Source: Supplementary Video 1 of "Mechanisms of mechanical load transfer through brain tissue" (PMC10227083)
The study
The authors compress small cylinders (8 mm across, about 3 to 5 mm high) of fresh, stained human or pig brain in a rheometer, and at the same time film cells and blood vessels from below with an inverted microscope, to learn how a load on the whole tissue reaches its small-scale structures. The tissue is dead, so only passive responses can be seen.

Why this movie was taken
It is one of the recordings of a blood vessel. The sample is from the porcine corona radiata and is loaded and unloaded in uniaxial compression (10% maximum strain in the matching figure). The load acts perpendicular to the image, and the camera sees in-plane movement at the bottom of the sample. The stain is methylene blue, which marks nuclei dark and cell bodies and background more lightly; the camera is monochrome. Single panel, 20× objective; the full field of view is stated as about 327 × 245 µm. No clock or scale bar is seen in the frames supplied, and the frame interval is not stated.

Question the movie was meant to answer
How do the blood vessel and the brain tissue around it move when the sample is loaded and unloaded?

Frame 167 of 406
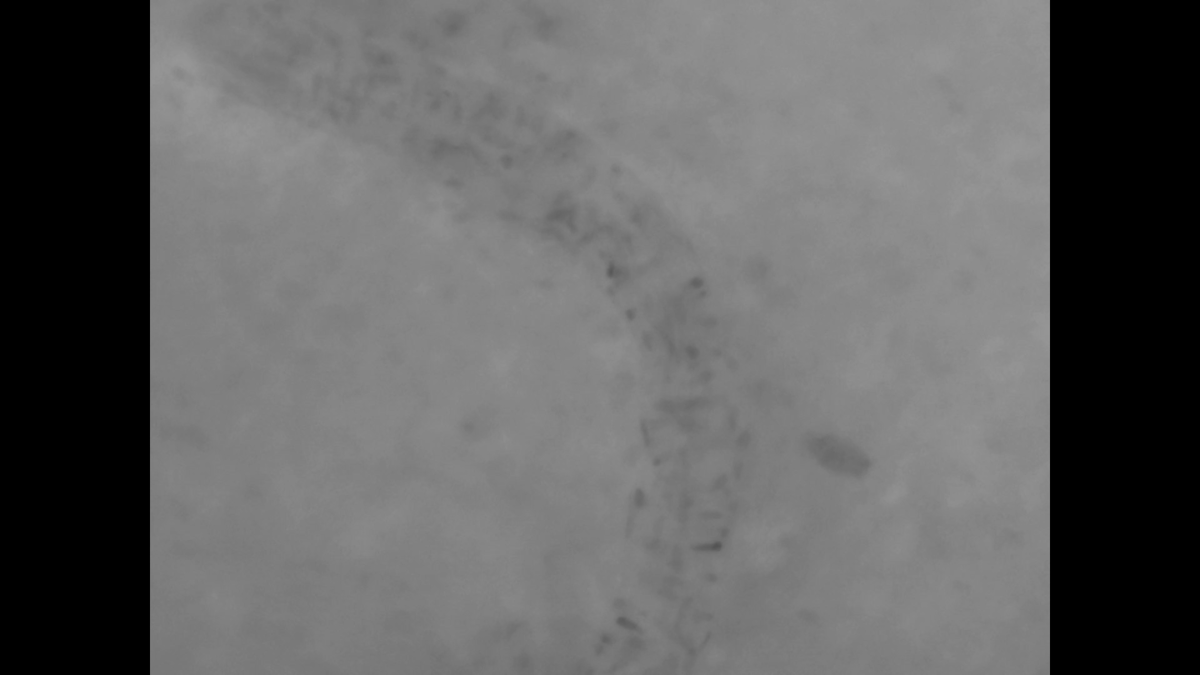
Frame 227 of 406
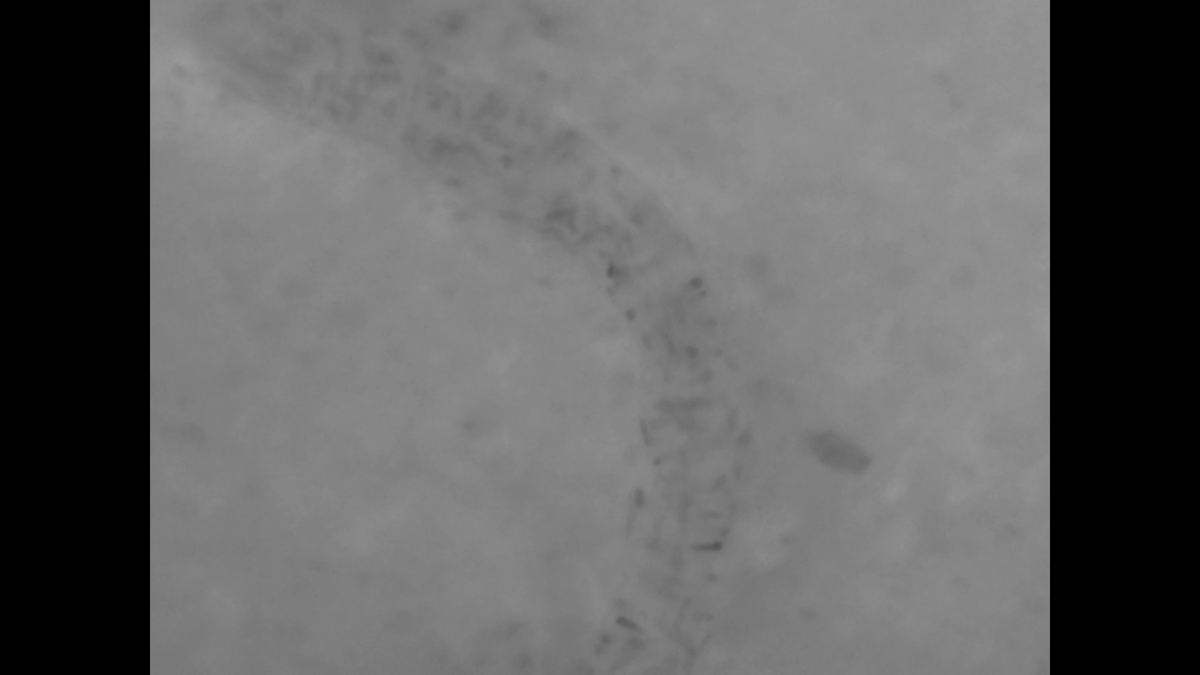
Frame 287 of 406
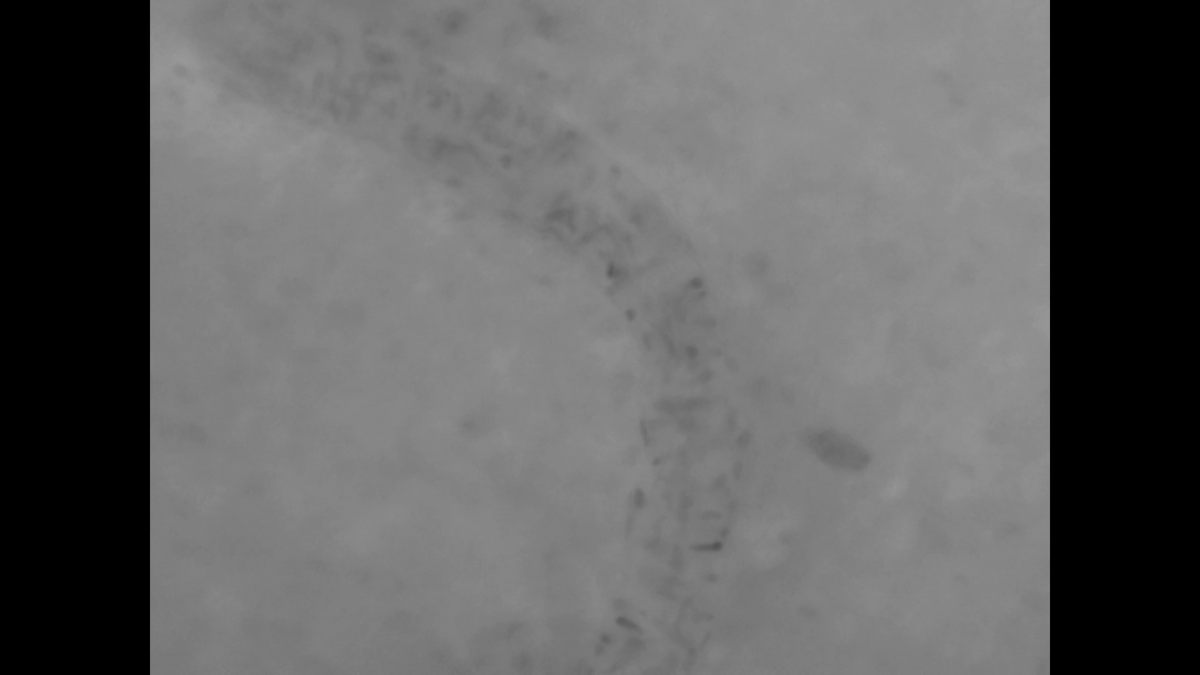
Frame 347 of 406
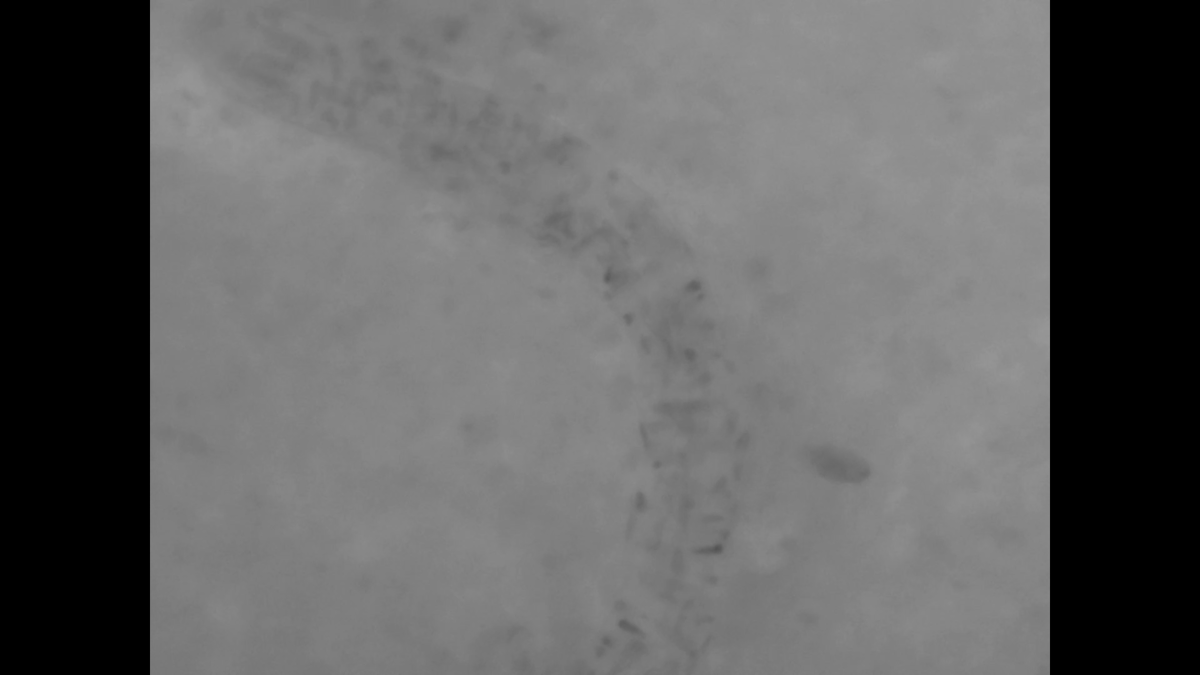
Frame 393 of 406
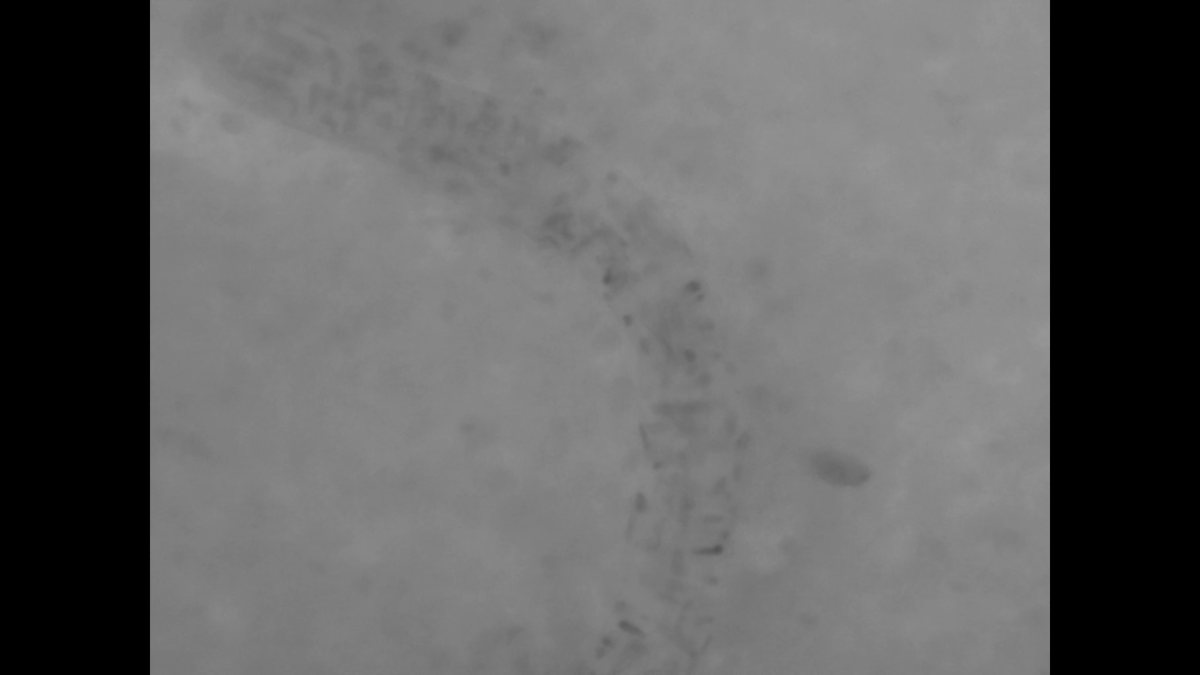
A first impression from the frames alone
Wall and tissue recover by very different fractions, leaving a residual offset. Seen (earlier measurements): by frame 393 the lower wall nuclei regain about 70 to 80% of a small path, the body about 45%, and the spot outside the bend less than a fifth of a much longer path. Inference: after slip under load, the interface may stick or rub during unloading, so wall and tissue return together near the bend and keep their offset. This would be mechanical hysteresis localised at vessels. The wall path is short, so its recovery fraction is the least certain, and slow viscoelastic recovery is still running when the movie ends.

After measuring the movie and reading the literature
Squeezed brain tissue returns less than its vessel
When a squeezed piece of dead pig brain starts to be released, a small blood vessel returns most of its very short path while the tissue that slid up to about 15 micrometres past it mostly does not, but tissue far from the vessel also fails to return, so this is mainly a property of the whole sample in a film that seems to stop before unloading ends.

When this cylinder of dead pig brain is squeezed, tissue streams upward past a small vessel whose lower part hardly moves. The question is what happens on release. This sample has no force trace, no full unloading and no second cycle in print, so lasting change and mechanism cannot be tested; what follows is displacement only.

The recovery numbers are right. The lower wall regains about three quarters of a 4-5 pixel path, the dark body 44% of 44 pixels, and the small spot outside the bend 11% of 46 pixels, about 17 micrometres. Starting from frame 29 instead of frame 10 raises the lower wall to nearly 100%, because its path is so short.

The proposed meaning, hysteresis localised at vessels, fails its own main refutation test. Recovery is below one half in 27 of 27 tissue patches near the vessel, 46 of 49 at middle distance and 29 of 32 far away, with medians of 0.33, 0.40 and 0.30. The residual is therefore tissue-wide, and the contrast is mainly between returning tissue and an anchored vessel. Supplementary Video 2, one other sample, agrees: the first cycle leaves a large shift, the second a small one, and vessel and tissue then shift together. My two methods differ there by 12-37 pixels.

Timing adds a warning. Matching five tracks to the published curves gives half a second per image: about 9.5 seconds of loading and 3.5 of unloading. If the plate rises as slowly as it fell, which is not stated, it was still rising at the end. Motion was already slowing, so this is not the whole cause.

One local feature remains, seen at one object. At the spot, about 40 pixels of forward slip are followed by 0-3 pixels back; at the other six rows along the outer flank, 18-28% is reversed, and an object 30 pixels away recovers 30%. Sticking or a local tear could give this. Three things weaken it: equally low recovery appears in three other patches of 108 at lower tracking quality, two of them not near the vessel; the spot's sudden jump on loading was shared by tissue elsewhere; and it was not repeated.

The paper, the nearest known work, reports the sliding and plots the loading of this sample, but stops at 15 seconds. It shows permanent rearrangement in another sample at 20% strain. Conditioning and hysteresis of brain tissue are well known. What is left as new is a measured unloading of one sample. I judge the observation confirmed, the interpretation partly supported, and the finding a new case of a known kind.

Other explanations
1. Sticking or rubbing on the wall during unloading, at one place on the outer bend only (about 20%). For: 0-7% reverse slip at 1 object, against 18-28% at the other 6 outer rows. Against: 1 object, 1 cycle; patches with equally low recovery also occur away from the vessel at lower correlation (3 of 108 other than the spot, 2 of them not near the vessel); most other rows do slip back partly.
2. Local detachment or tear at that place (about 20%, not separable from 1). For: the spot moved little at first, then ~10 px in one image. Against: that jump is not specific, since the spot above the vessel moved ~13 px in the same image and recovers 0.25, and the far upper right also moved fast then; freed tissue should follow its returning neighbours.
3. Friction on the glass as a contributor (about 35%). For: field-wide residual. Against: PBS was added so that contact can be assumed frictionless. Not measured.
4. Depth difference between spot and wall in wide-field images (about 10%): may affect which layers are compared, not the residual itself.
5. Tracking error on the spot (<3%): correlation 0.93 in 60 variants and visible in every image.
Percentages overlap, as contributors can act together.

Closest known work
PMC10227083 (opened; source, nearest): same slip on loading, and permanent vessel-tissue rearrangement in another sample at 20%; what is left as new is only the measured unloading of this 10% sample. PMC8415910 (opened by passages): hysteresis, conditioning and stress relaxation as standard brain tissue behaviour; the same kind of effect in mechanical tests, with no reverse slip at a vessel in the passages read. PMC9065595 (opened by passages): finite element model of brain veins; passages read do not describe how veins are joined to brain, and the source paper says such models assume no relative displacement. PMC8599150 (search abstract only, not opened): blast model with detailed vessels. Nine searches found no measurement of reverse slip at a brain vessel wall; open-access titles and abstracts only.

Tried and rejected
- Residual confined to vessels: rejected; 29 of 32 far patches also recover less than half.
- Early end of the film as the only cause: not sufficient.
- Sticking along the whole vessel: rejected; slip reverses partly at the other 6 outer rows.
- The spot's jump as proof of a local break: dropped; other tissue jumped in the same image.
- Offset growing over cycles in Video 2: none from cycle 1 to 2 (vessel and neighbours within ~1 px in most patches); after cycle 1 a ~5 px difference could not be separated from a smooth gradient.
- My first reading of 'spot' as the oval body, which seemed to contradict the reader; corrected in a check.
- Low-correlation patches, e.g. inner flank y=460.

